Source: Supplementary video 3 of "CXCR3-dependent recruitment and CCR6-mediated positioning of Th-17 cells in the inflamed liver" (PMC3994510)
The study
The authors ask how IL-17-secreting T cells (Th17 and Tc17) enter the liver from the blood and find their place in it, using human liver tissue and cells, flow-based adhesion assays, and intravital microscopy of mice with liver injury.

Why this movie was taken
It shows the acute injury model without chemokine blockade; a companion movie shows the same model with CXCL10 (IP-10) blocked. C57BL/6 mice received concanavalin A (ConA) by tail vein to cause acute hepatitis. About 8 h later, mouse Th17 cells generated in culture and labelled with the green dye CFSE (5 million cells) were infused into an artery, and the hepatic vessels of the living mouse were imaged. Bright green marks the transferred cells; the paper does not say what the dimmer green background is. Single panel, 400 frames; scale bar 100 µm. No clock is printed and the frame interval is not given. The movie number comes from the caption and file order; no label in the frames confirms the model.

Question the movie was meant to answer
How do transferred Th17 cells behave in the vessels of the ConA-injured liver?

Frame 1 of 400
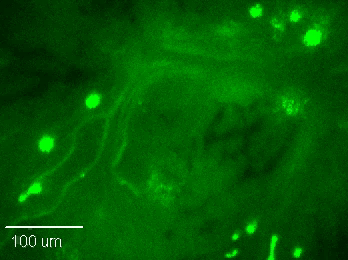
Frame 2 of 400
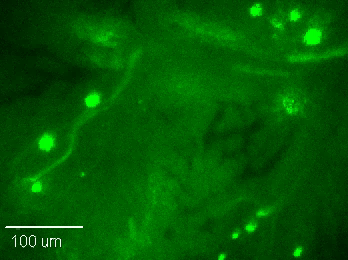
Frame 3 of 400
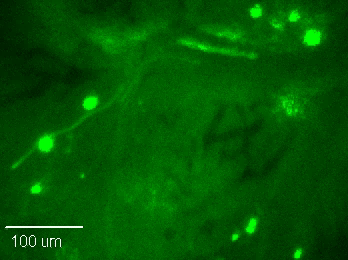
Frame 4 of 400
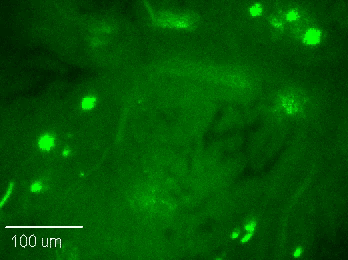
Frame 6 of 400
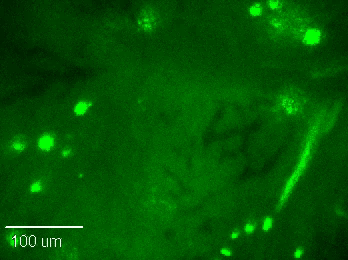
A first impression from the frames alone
A tissue island with dark channels carries little visible Th17 traffic, while labelled cells run around its edges. In the sheet frames, tracks bend round the left margin of this domain (23, 46, 160, 343, 354) and its right margin (6, 8, 320, 365). None clearly runs through the branching dark channels inside it, although these keep their layout for the whole movie. The only bright cell to stay here stops at the upper margin (frame 88 onward). From established knowledge, ConA injury can disturb sinusoidal perfusion, and red cells absorb the light used to excite CFSE, so packed blood would look dark. The channels may therefore be stagnant or congested sinusoids. If so, local perfusion would limit where Th17 cells can arrest, independently of any chemokine, and would bias comparisons between fields. They could instead be shadows of deeper vessels or perfused channels that few labelled cells enter.

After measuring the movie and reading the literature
Transferred Th17 cells bypass a liver patch
In one inflamed mouse liver, labelled T cells ran along both sides of a patch about a tenth of a millimetre wide but hardly entered it, and the movie cannot show whether blood flow had stopped there or cells simply took other paths.

The test this idea needs most, a measure of flow inside the patch, cannot be made from this movie: no dye marks plasma or red cells, and no uninjured liver is shown.

The first reader saw a bright tissue island that labelled Th17 cells seemed to skirt, and proposed that its dark channels were stagnant sinusoids. Projecting all 400 frames confirms part of this. There is a sharp hole about 99 µm across over the channels, with 0 strict passages in 399 frames; a more sensitive setting finds one dim event. The hole is present in both halves of the movie.

The island as a whole is not avoided. Its left half had 25 passages; in frames 90-94 one cell crosses into it while another stays at the upper edge. Within the hole, the channels are no emptier than the tissue between them (4.1% against 4.5% of pixels). Nor is the patch the only quiet place: a strip at upper left carries almost nothing. Holes at least as large occur in 3 of 3 companion movies. Those carry fewer cells, but the main movie thinned to comparable traffic shows holes of similar size.

In the examples followed, cells move right to left in the top vessel and down its branches, so it probably supplies the sinusoids on both sides. The simplest account is uneven delivery: cells take a few favoured paths and the patch lies between them. Its cause is untested.

Darkness does not settle it. In the left field, cells do run along darker lines, which suggests the dark channels are sinusoids; but that means moving blood looks dark as well. An apparent flicker in the channels proved to be frame jitter at their edges. With that controlled, the channels fall below untrafficked tissue in one brightness range and above it in another, and known routes differ by only about 10%.

The paper counts adherent cells per field and does not discuss local perfusion in the passages read. Fig. 4C shows this field, with one arrow on the cell at the patch margin; the supplementary figures concern other experiments. Six random fields were also checked, which lessens concern about bias.

ConA microthrombi and hypoxia are known, as are liver foci without perfusion that T cells do not enter. What is left is one measured gap in Th17 traffic. A plasma tracer in the same field, and the same map in uninjured liver, would decide it.

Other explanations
1. Stagnant or plugged sinusoids after ConA, probability 0.2. For: fixed layout, 0 strict passages, dark lines that elsewhere carry cells, known ConA microthrombi. Against: the tissue between channels is equally empty; holes as large occur in the CCl4 movies; darkness is not specific. Flicker test inconclusive: cell-free frame-to-frame variance in the channels 3.67 (50-60 grey) and 4.29 (60-70), trafficked pixels 4.26 and 4.43, untrafficked 3.91 and 4.04. The first bin leans towards no flow and the second towards flow; the positive control separates by only about 10%.
2. Ordinary draining sinusoids or a collecting venule that labelled cells seldom reach, probability 0.15. For: untrafficked dark lines in mmc5 and at upper left. Against: no flow direction can be read.
3. Deep shadows or cells out of focus, probability 0.05. For: 10x/0.30 widefield. Against: narrow channels (best ridge scale sigma 4 px); blurred cells are detected elsewhere.
4. Noise or drift: rejected.

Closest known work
Nearest: PMC5958313 (opened, passages). In Listeria-infected mouse liver, dextran shows non-perfused foci with a transition zone of about 100 µm; transferred CD8 T cells were never seen in the core and rarely in the transition zone. Same: transferred T cells absent from a patch of similar scale. Differs: infection, perfusion measured, CD8 cells.
PMC4057701 (opened, passages): review, ConA causes intrasinusoidal fibrin and microthrombi with red cells and platelets.
PMC8056117 (opened, passages): sinusoidal hypercoagulation and hypoxia 6 h after ConA.
PMC5124046 (opened, passages): MRI, ConA lowers whole-liver perfusion from 245 to 200 ml/min/100 g.
PMC4460118 (opened, passages): CXCR3 ligands and CD4 T cells in ConA liver; no perfusion.
PMC2410252 (abstract only): acetaminophen, centrilobular microvascular congestion.
Left as new: one Th17 traffic map with a fixed gap in ConA liver, cause unknown.

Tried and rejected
Noise, drift and repeated frames as causes of the hole. Darkness as a sign of stopped blood: used routes are dark too. Excess flicker as proof of flow: edge jitter (correlation with gradient 0.65). Missing flicker as proof of stasis: positive control too weak. Change in the channels over time: none. Exclusion from the whole island: left half has 25 passages. My earlier statements that no other region was as empty, and that the CCl4 hole was an exception, were wrong: the upper-left strip is also quiet and all three other movies have holes at least as large.

